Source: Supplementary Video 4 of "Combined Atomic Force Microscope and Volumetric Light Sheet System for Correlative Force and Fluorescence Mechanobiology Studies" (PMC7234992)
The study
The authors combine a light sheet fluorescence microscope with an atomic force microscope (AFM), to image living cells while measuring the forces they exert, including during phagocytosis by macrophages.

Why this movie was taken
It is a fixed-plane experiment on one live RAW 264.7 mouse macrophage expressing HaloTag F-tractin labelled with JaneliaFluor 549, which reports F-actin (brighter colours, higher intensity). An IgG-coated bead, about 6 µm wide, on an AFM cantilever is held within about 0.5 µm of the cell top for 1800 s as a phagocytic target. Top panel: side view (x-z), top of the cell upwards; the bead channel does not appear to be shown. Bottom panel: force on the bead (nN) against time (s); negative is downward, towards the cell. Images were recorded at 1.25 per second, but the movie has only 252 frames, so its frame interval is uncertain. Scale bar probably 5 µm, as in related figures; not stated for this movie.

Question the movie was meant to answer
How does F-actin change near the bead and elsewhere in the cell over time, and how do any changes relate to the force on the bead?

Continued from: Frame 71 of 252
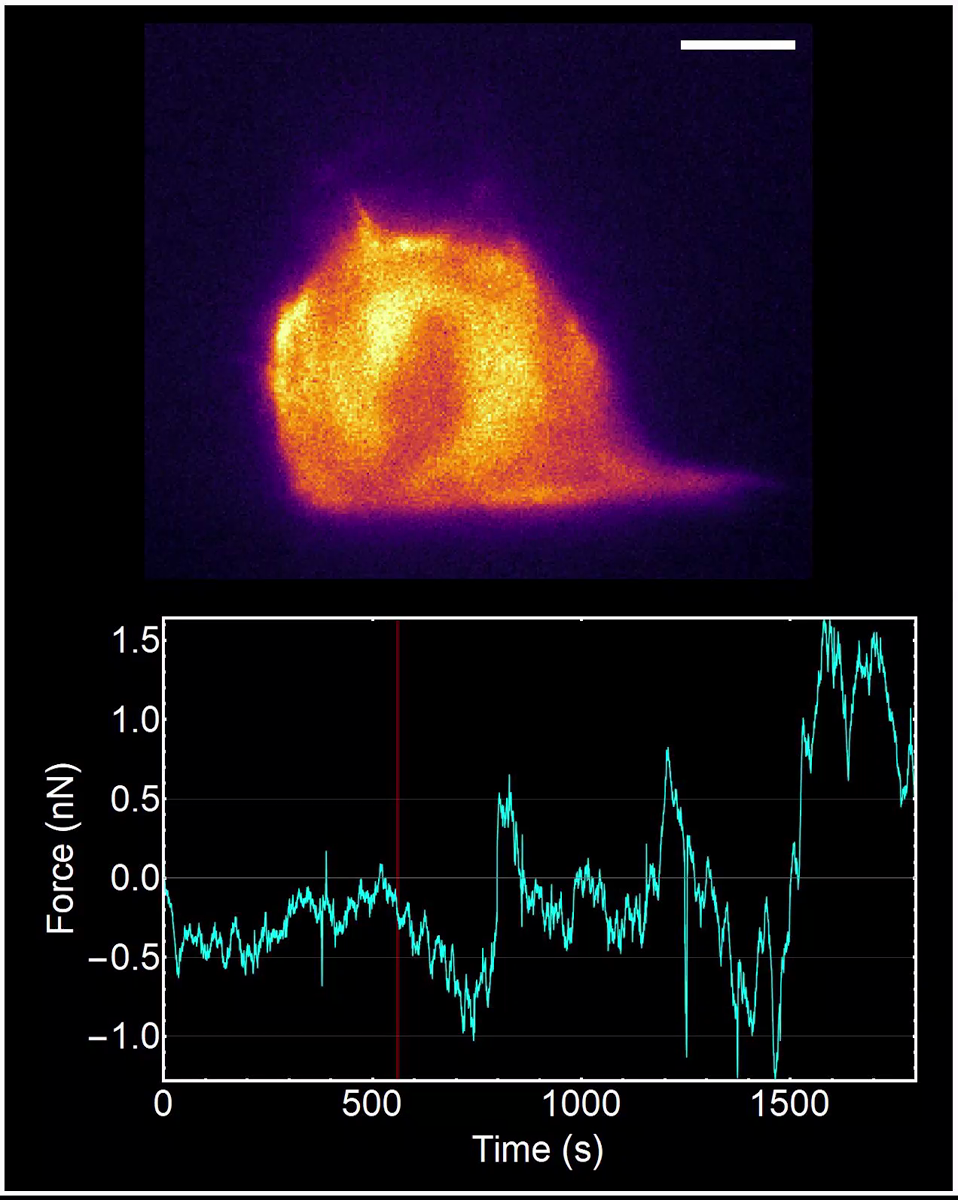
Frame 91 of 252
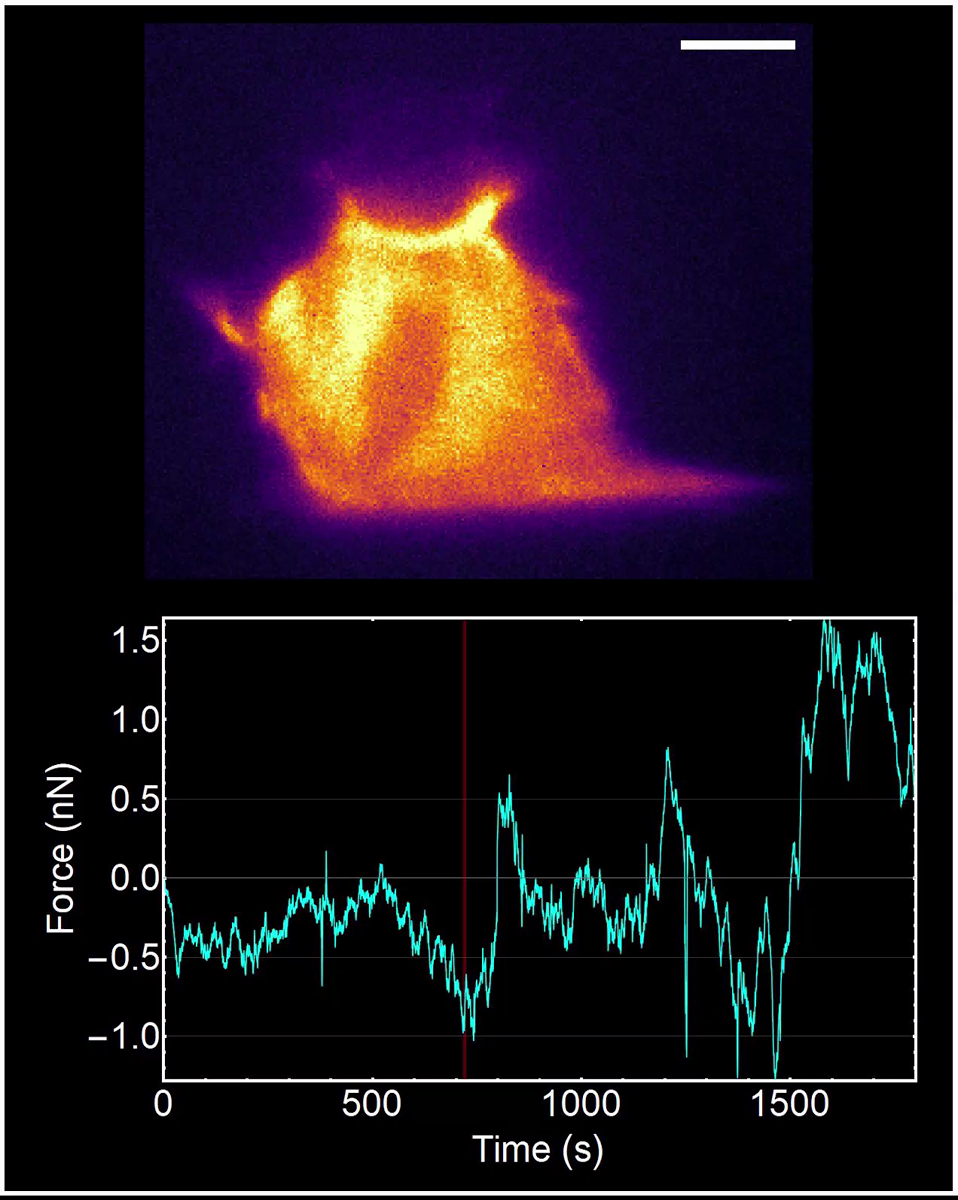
The macrophage now builds the clearest cup-like structure so far, as its pull on the bead approaches 1 nN. Until about 640 s its F-actin patches remain transient: one flares near the basal extension, another at the shoulder, and the upper cell rounds. Both apical corners then rise, and by 720 s a continuous, intense F-actin band lines a concave apex between them. The corners stand roughly 7 µm apart if the bar is 5 µm, a good fit to the bead, and the shoulder-side one flares outward. This strengthens the case for a phagocytic cup, with Fcγ-receptor signalling probably driving Arp2/3 assembly, though bead contact is still inferred.

Force partly eases near 630 s, then falls in steps to about −0.95 nN. Much of this pull precedes the bright band, which appears only after about 695 s, so the band may reinforce a loaded contact rather than start the pull. The shoulder side straightens into a slope, consistent with actomyosin tension. The opposite flank also brightens and extends a spike, so assembly is not confined to the apex.

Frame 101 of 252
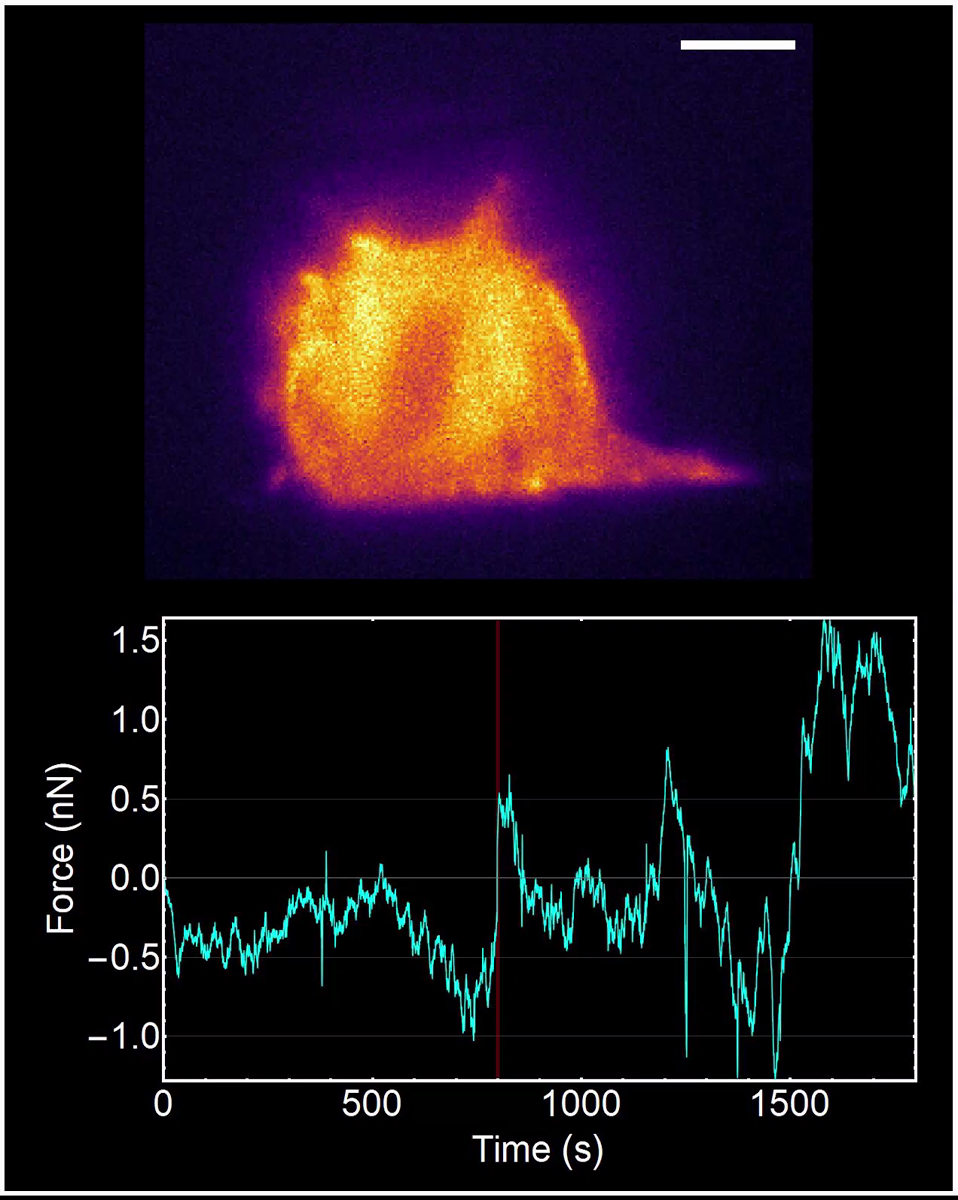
The macrophage loses its cup-like apical F-actin band, then switches abruptly from pulling on the bead to pushing it. The band vanishes within about 20 s of 720 s, yet pull peaks near −1.0 nN around 745 s. This weakens my suggestion that it reinforced the load; the band is not needed to hold peak force, at least in this plane. F-actin stays dense at the shoulder-side corner until about 760 s, then thins as the pull becomes uneven. The raised corners and shallow dip remain, so a partial cup is still possible.

Brief F-actin patches appear along both sides, probably local ruffling. Between about 785 and 800 s, the straight shoulder slope rounds outward while the basal extension narrows and begins to shorten. In the same seconds the apex and both corners sink together by about 0.4 µm, if the bar is 5 µm, as force swings from about −0.8 toward +0.5 nN. Released tension, through bond rupture or loosened adhesion, could explain the lost pull and rounding. Positive force needs something more, but no apical F-actin burst accompanies it and the cell top is not rising here. A push from outside this plane, or a small downward shift of the bead onto the cell, would fit better than upward protrusion.

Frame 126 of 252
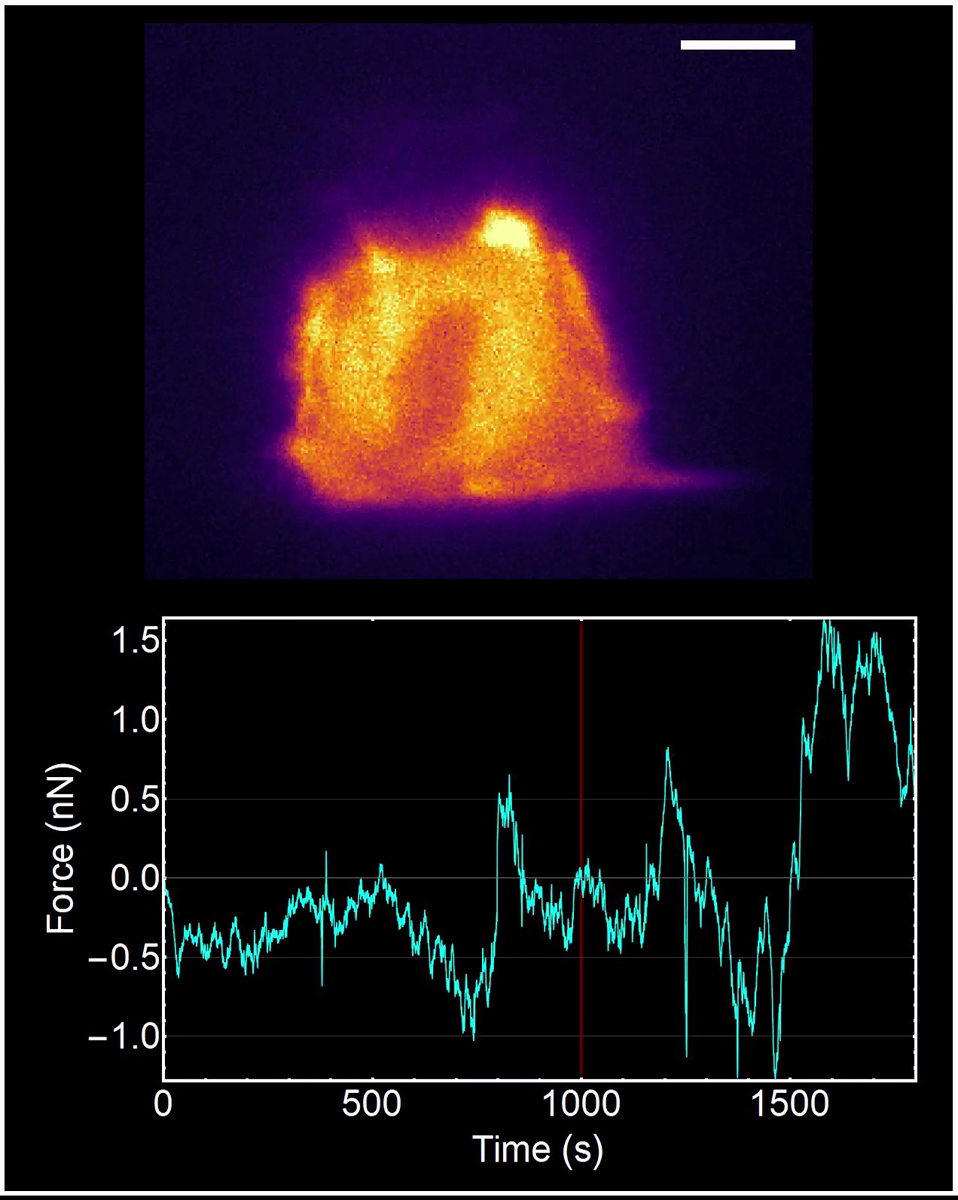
The macrophage stops pushing, rebuilds a weak pull and concentrates F-actin at its shoulder-side apical corner. Upward force peaks near +0.65 nN around 830 s, then is lost by about 860 s as the rounded shoulder straightens into a slope. The apex keeps sinking during the push, by about another 0.5 µm (if the bar is 5 µm), while the basal extension retracts by 2–3 µm. The shoulder-side corner rises again only as the push is lost. The push is therefore not outward growth of the cell top in this plane; loss of adhesion at the extension may have let the cell settle or shift.

From about 865 s, the thin corner process swells into a knob, rises, then broadens into a dense F-actin mass by 970 s. Sustained local Arp2/3 assembly probably feeds it, as in a large ruffle or one arm of a cup. The dip's floor gains no matching band, so a complete cup is not evident. Pull reaches only about −0.45 nN, well below the earlier −1.0 nN, so even this very bright F-actin does not predict strong pulling.

By 1000 s, the mass is lower and more compact, the slope bulges again and force returns near zero, suggesting that tension has relaxed. Flank patches come and go, while the basal extension thins and trails transient processes, probably from partial retraction.

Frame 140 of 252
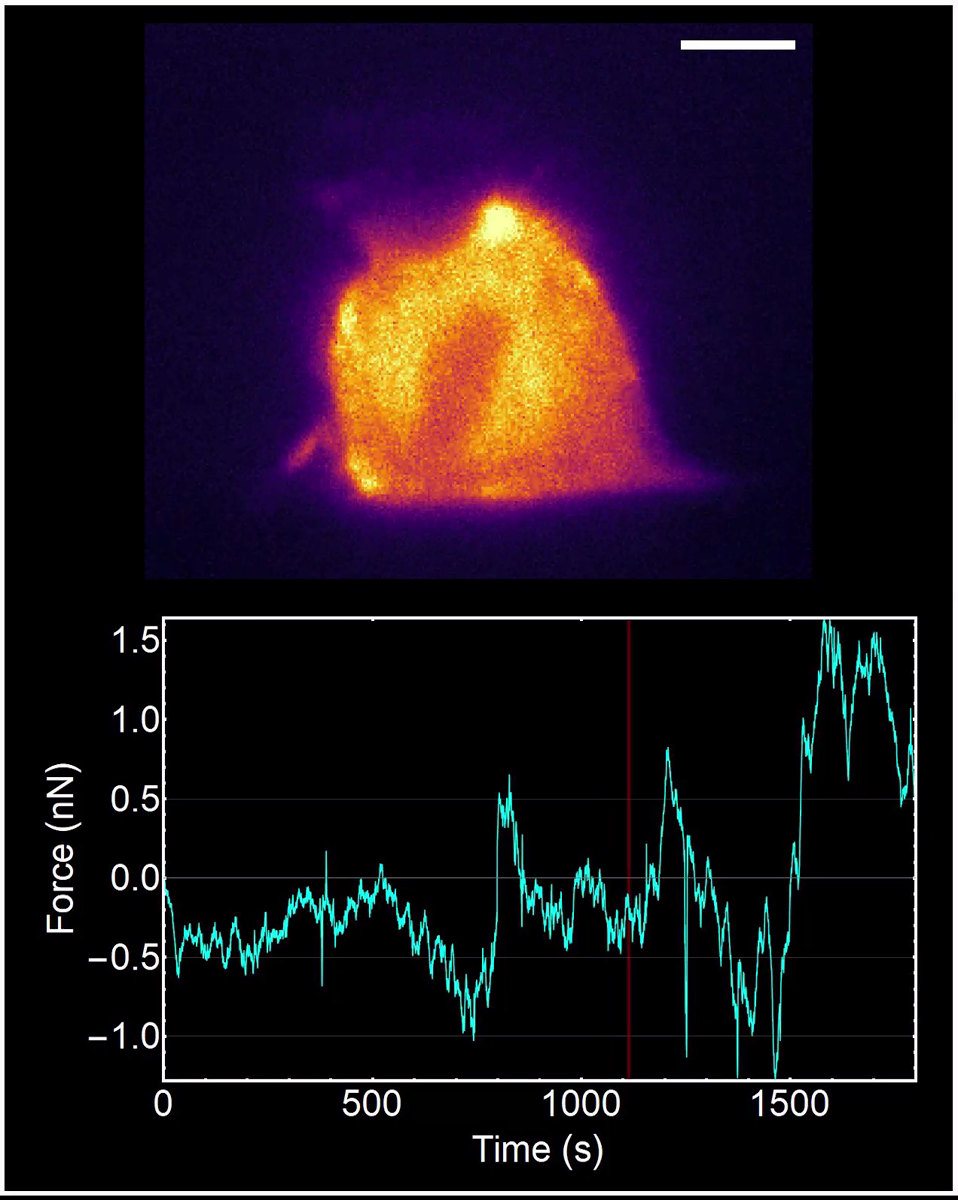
The macrophage draws in its flank and shifts its body toward the basal extension, while keeping F-actin dense at the shoulder-side corner. That corner lasts over 100 s, unlike the earlier flares, and keeps its place to within about 0.6 µm while the body moves beneath it, as if anchored to something outside the cell, perhaps the bead. It sharpens to a peak near 1045 s, then becomes blunt and compact, as expected if Arp2/3 assembly keeps pace with disassembly.

The flank edge retracts about 1.5 µm, if the bar is 5 µm, mostly after 1060 s. F-actin patches flare repeatedly at its base, near 1035 s and again from about 1090 s, perhaps at adhesions. A thin, angled process remains there, probably a retraction fibre still attached to the substrate. The nucleus tilts and moves the same way, consistent with actomyosin contraction. The flank-side apical corner recedes into a slope with only faint processes above it, so a two-sided cup is less evident in this plane.

Force briefly reaches about +0.1 nN, then falls to −0.45 nN by about 1095 s before easing. Contraction may add to this modest pull. Meanwhile the shoulder slope rounds without any push, so rounding alone does not push the bead.

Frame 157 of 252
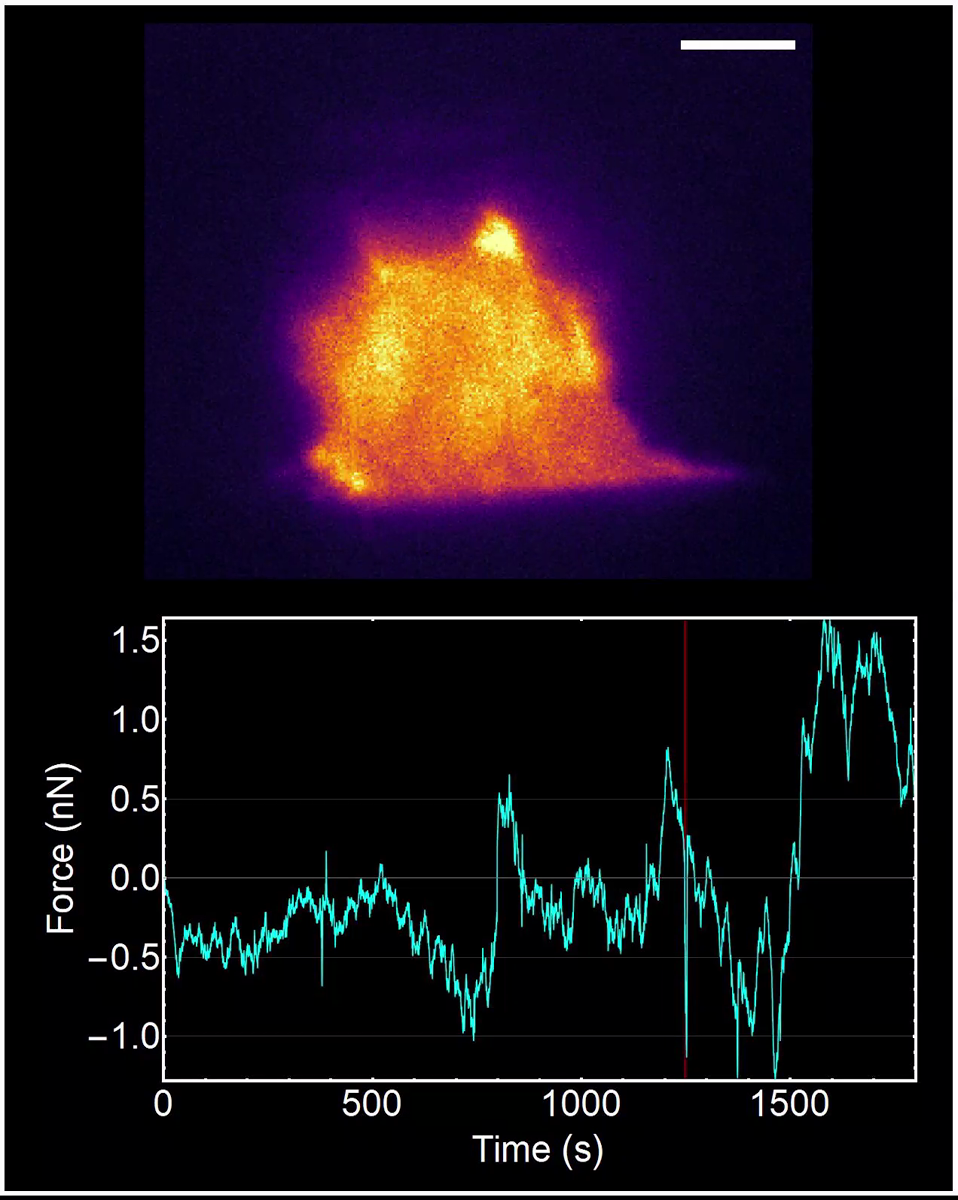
The macrophage re-extends its flank, reversing part of the recent retraction, and makes a second, stronger push on the bead. The flank base first sends out several short, actin-containing processes, probably exploratory or left attached during retraction. By about 1185 s the flank bulges outward again, and the flank-side apical corner sharpens, briefly gaining an F-actin patch near 1200 s.

Force climbs from about −0.45 nN near 1145 s to +0.8 nN near 1207 s, mostly in the last 20–25 s. Over this climb the apex sinks by about 0.5 µm and the dense shoulder-side corner by about 0.8 µm (if the bar is 5 µm), and no apical burst appears. As in the first push, the cell top lowers rather than protrudes. The push may therefore come from cytoplasmic pressure, cell-body movement against a bead set slightly lower, or actin outside this plane. The nuclear shadow fades around the peak, suggesting the cell body is shifting through the plane.

Force then eases to about +0.3 nN as the slope indents beneath a new F-actin patch, probably a ruffle. A seconds-long drop to −1.1 nN around 1250 s resembles the earlier spike and is too brief for this remodelling.

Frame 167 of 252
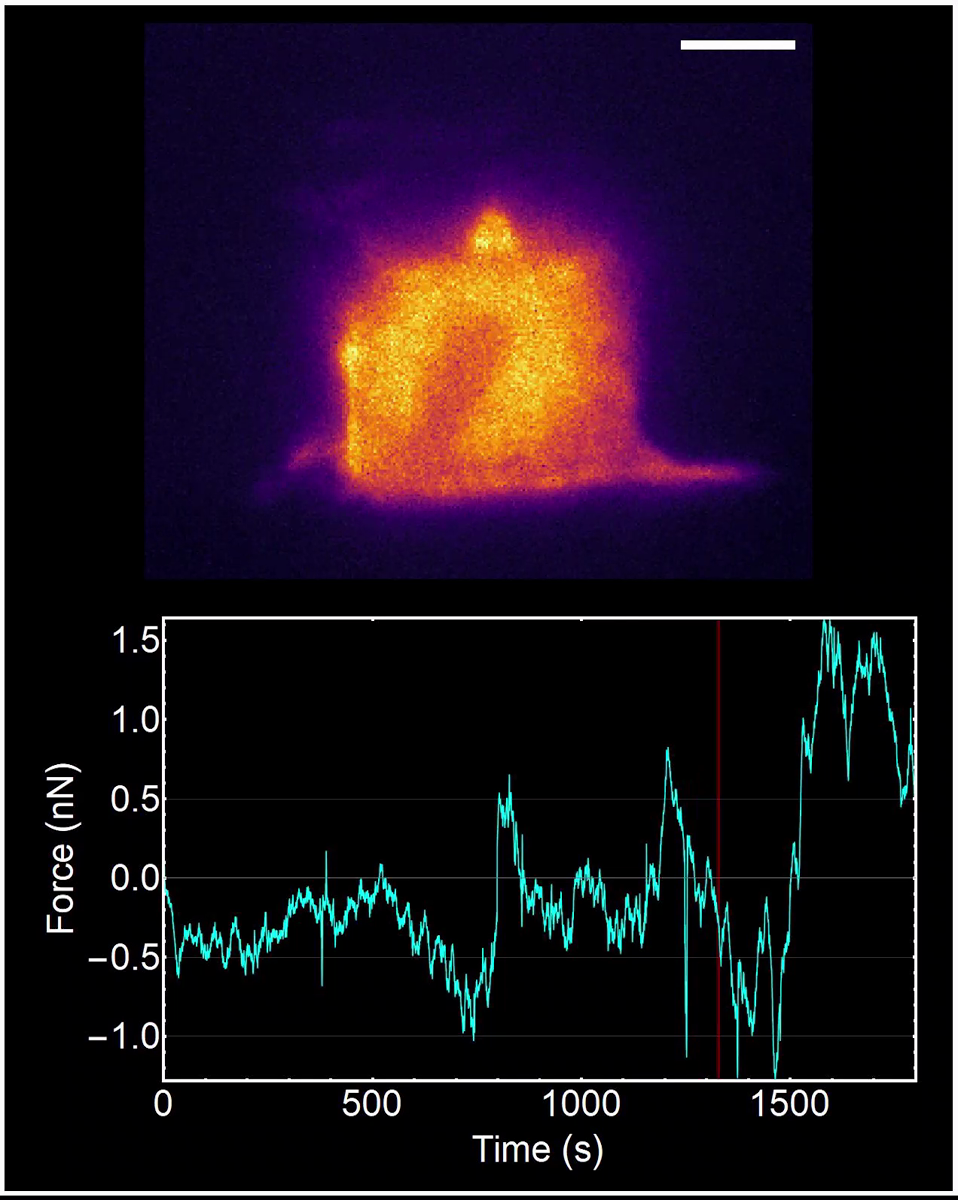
The macrophage contracts its flank while its opposite shoulder spreads outward, as the force on the bead changes from a weak push to a modest pull. The shoulder's F-actin patch becomes an upright band with a veil beyond it, then reappears higher, at the top of the shoulder, near 1290 s. This suggests a travelling, Arp2/3-driven ruffle. The veil then fades, but the body fills in behind it, turning the indented slope into a nearly vertical side. The flank draws in by about 1.3 µm (if the bar is 5 µm), leaving a probable retraction fibre at its base, while the tilted nuclear shadow returns.

The long-lived apical F-actin mass shrinks and dims but stays in place, now nearer mid-apex because the shoulder has spread past it. It holds its position while the body moves on both sides, as expected of an assembly anchored at the edge of the bead rather than of a free ruffle, though the bead is not seen.

Force falls to about −0.3 nN, rebounds to +0.1 nN near 1300 s, then drops to about −0.25 nN. The flank is already straight before that rebound, so contraction alone does not explain the pull.

